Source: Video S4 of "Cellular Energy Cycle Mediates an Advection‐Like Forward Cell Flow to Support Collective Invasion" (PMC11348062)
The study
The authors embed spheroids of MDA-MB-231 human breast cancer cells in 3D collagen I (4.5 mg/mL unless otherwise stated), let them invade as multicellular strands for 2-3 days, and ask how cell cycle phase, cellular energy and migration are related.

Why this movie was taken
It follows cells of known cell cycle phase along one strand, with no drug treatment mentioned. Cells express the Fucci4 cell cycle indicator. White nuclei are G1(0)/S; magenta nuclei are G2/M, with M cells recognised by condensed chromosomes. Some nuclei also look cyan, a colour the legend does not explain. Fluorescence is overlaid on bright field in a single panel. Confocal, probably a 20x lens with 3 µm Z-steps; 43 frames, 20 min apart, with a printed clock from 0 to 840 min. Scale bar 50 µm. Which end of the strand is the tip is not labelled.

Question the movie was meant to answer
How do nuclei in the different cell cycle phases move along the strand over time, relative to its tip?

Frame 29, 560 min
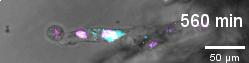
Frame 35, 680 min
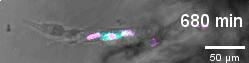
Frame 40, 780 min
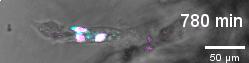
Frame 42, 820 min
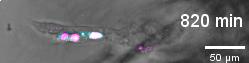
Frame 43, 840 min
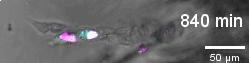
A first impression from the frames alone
SLBP signal seems to leave the nucleus before it leaves the surrounding cytoplasm. Seen: this nucleus is near-white early in the movie. From about 640 to 720 min its core becomes more histone-dominated while strong SLBP-only signal remains on both sides. At 780-800 min a histone-dominated nucleus still carries SLBP-only flanks, and by 840 min the flanks near the front pair are gone. Established: the SLBP reporter is lost as S phase ends. Inference: degradation may start in the nucleus and leave a cytoplasmic pool for an hour or more. Alternatively, the nucleus thinned at 480 min may have leaked reporter and regained it poorly. Nuclear ratio alone would time the S/G2 change differently from whole-cell SLBP, so phase calls in squeezed cells could be shifted.

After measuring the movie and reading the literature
Cell-cycle marker not shown leaving nucleus first
In one invading breast cancer cell (1 of 1 that could be followed), the S-phase marker looked dimmer in the nucleus than beside it for about 40 minutes, but the nuclear signal then rose again, and the lasting loss appeared in nucleus and cytoplasm within the same 20-minute step.

The decisive test could not be run. Deciding whether SLBP reporter leaves the nucleus before the cytoplasm needs separate channels and z-slices, and only a small clipped overlay exists. What follows is one cell, one transition.

The described picture is there. At 680, 700 and 720 min a follower nucleus turns pink between cyan flanks: nuclear green falls from 244 to 187 while flank green stays near 220. The nucleus/flank ratio reaches 0.68; in 22 of 22 sampled frames before 660 min it was 0.97 or more. Simulated colour compression is too weak to do this.

The order inferred from it is not supported. In 4 of 4 frames between the dip and the lasting loss, nuclear green is higher than at 720 min (220-241 against 187). A degraded nuclear pool should not rise. The cyan flanks are not a remnant, because they accompany the cell from the first frames and appear around Cell #3, called G1(0)/S, in Fig. 4g. The lasting loss, seen in the last two frames, appears in both compartments between 800 and 820 min: nuclear green 233 to 155, flank green 193 to 149. Order within that step is unresolved.

Some measurements go the other way. The core index slips again to 0.77 and 0.88 at 780 and 800 min. Red falls as green returns at 740-760 min, so cytoplasm over the nucleus may imitate part of the recovery. The nucleus loses slightly more than the flanks in the final step. Early nuclear green is often saturated, which could hide a slow decline. Neighbours do not share the dip, and nuclear compaction alone fails because the nucleus stays small when green returns. The cause of the dip is therefore open. The two front nuclei may be exchanged at 820 min; both are green-poor.

My preferred reading is an apparent, reversible change in a cell that has reporter in both compartments, helped by overlap and clipping. A second nucleus, A, swings between 0.37 and 0.97 in the same index. Transient leak and re-import remains possible and untested.

SLBP in both compartments and its destruction after S phase are described for full-length protein. The source paper already stages strand cells manually against neighbours because intensity depends on position. The original Fucci4 paper and the images of Figs S2g and S7a could not be opened. As evidence for nuclear-first SLBP loss this should be dropped, on one cell; it does not show that such an order never occurs.

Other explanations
1. Nuclear-first degradation with a cytoplasmic pool (first reader), about 12%. For: three consecutive frames of falling ratio (0.92, 0.76, 0.68); index only 0.77-0.88 at 780-800 min; overlap could fake the recovery; early saturation. Against: nuclear green rises in 4 of 4 following frames, flanks pre-exist, loss falls in one shared step.
2. Transient leak or export and re-import, for example nuclear envelope rupture, about 15%. For: drop then rise with bright cytoplasm; the fragment keeps two of three described import elements (residue numbers). Against: the rise in flank sum starts at 600 min, before the dip, and includes neighbours; thinning at 480 min was followed by indices of 1.05 and 1.17, not a drop; no rupture marker.
3. Identity swap, about 8%. B and C merge at 560-600 min. At 640-760 min B is the middle of three nuclei. At 820 min the front pair may be exchanged; both are green-poor (0.38, 0.62), so loss holds if B is either. If B left view and a leader daughter replaced it, the loss is not B's.
4. Colour compression: simulated 4:2:0 JPEG shifted nuclear green by about 6 levels or less, against a dip of about 57. The real codec history is unknown.

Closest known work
Nearest opened: PMC3764509 (passages). It reports SLBP in both nucleus and cytoplasm, proteasomal degradation at the end of S, import elements RKRR31-34 and KRKL96-99, and that KRKL also matters for degradation. Same: two-compartment SLBP, loss after S. Differs: GFP fusions of SLBP isoforms in HeLa cells. Left as new: only an unexplained dip of about 40 min in one nucleus.
PMC5512176 (opened, passages): commentary stating that Fucci4 SLBP18-126 loss marks S to G2; no compartment order in the passages read.
PMC10958192 and PMC11564245 (opened, word search only): no relevant SLBP passage found.
PMC5548384 (Fucci4 original) and PMC5097008 (cyclin F and SLBP): tried, not in the open collection, so whether they show the order is unknown.
PMC5896979 (search abstract only): nuclear envelope rupture in confined migration.

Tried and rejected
Common focus or display change: A and C correlate (r 0.77) but not with B, so not used. Compaction alone: nucleus stays small after green returns. JPEG chroma bleed: too small in simulation. Flanks fading before the nucleus, in my first draft: withdrawn, because tight flank sums do not decline steadily. Flank sums alone as proof of loss: single-frame drops of 46-72% occur earlier (20, 100, 220, 340-tier excluded; also 480 min) and recover; the 820 min loss is kept only because nuclear green also falls, for the last two frames. Other movies: no SLBP reporter.

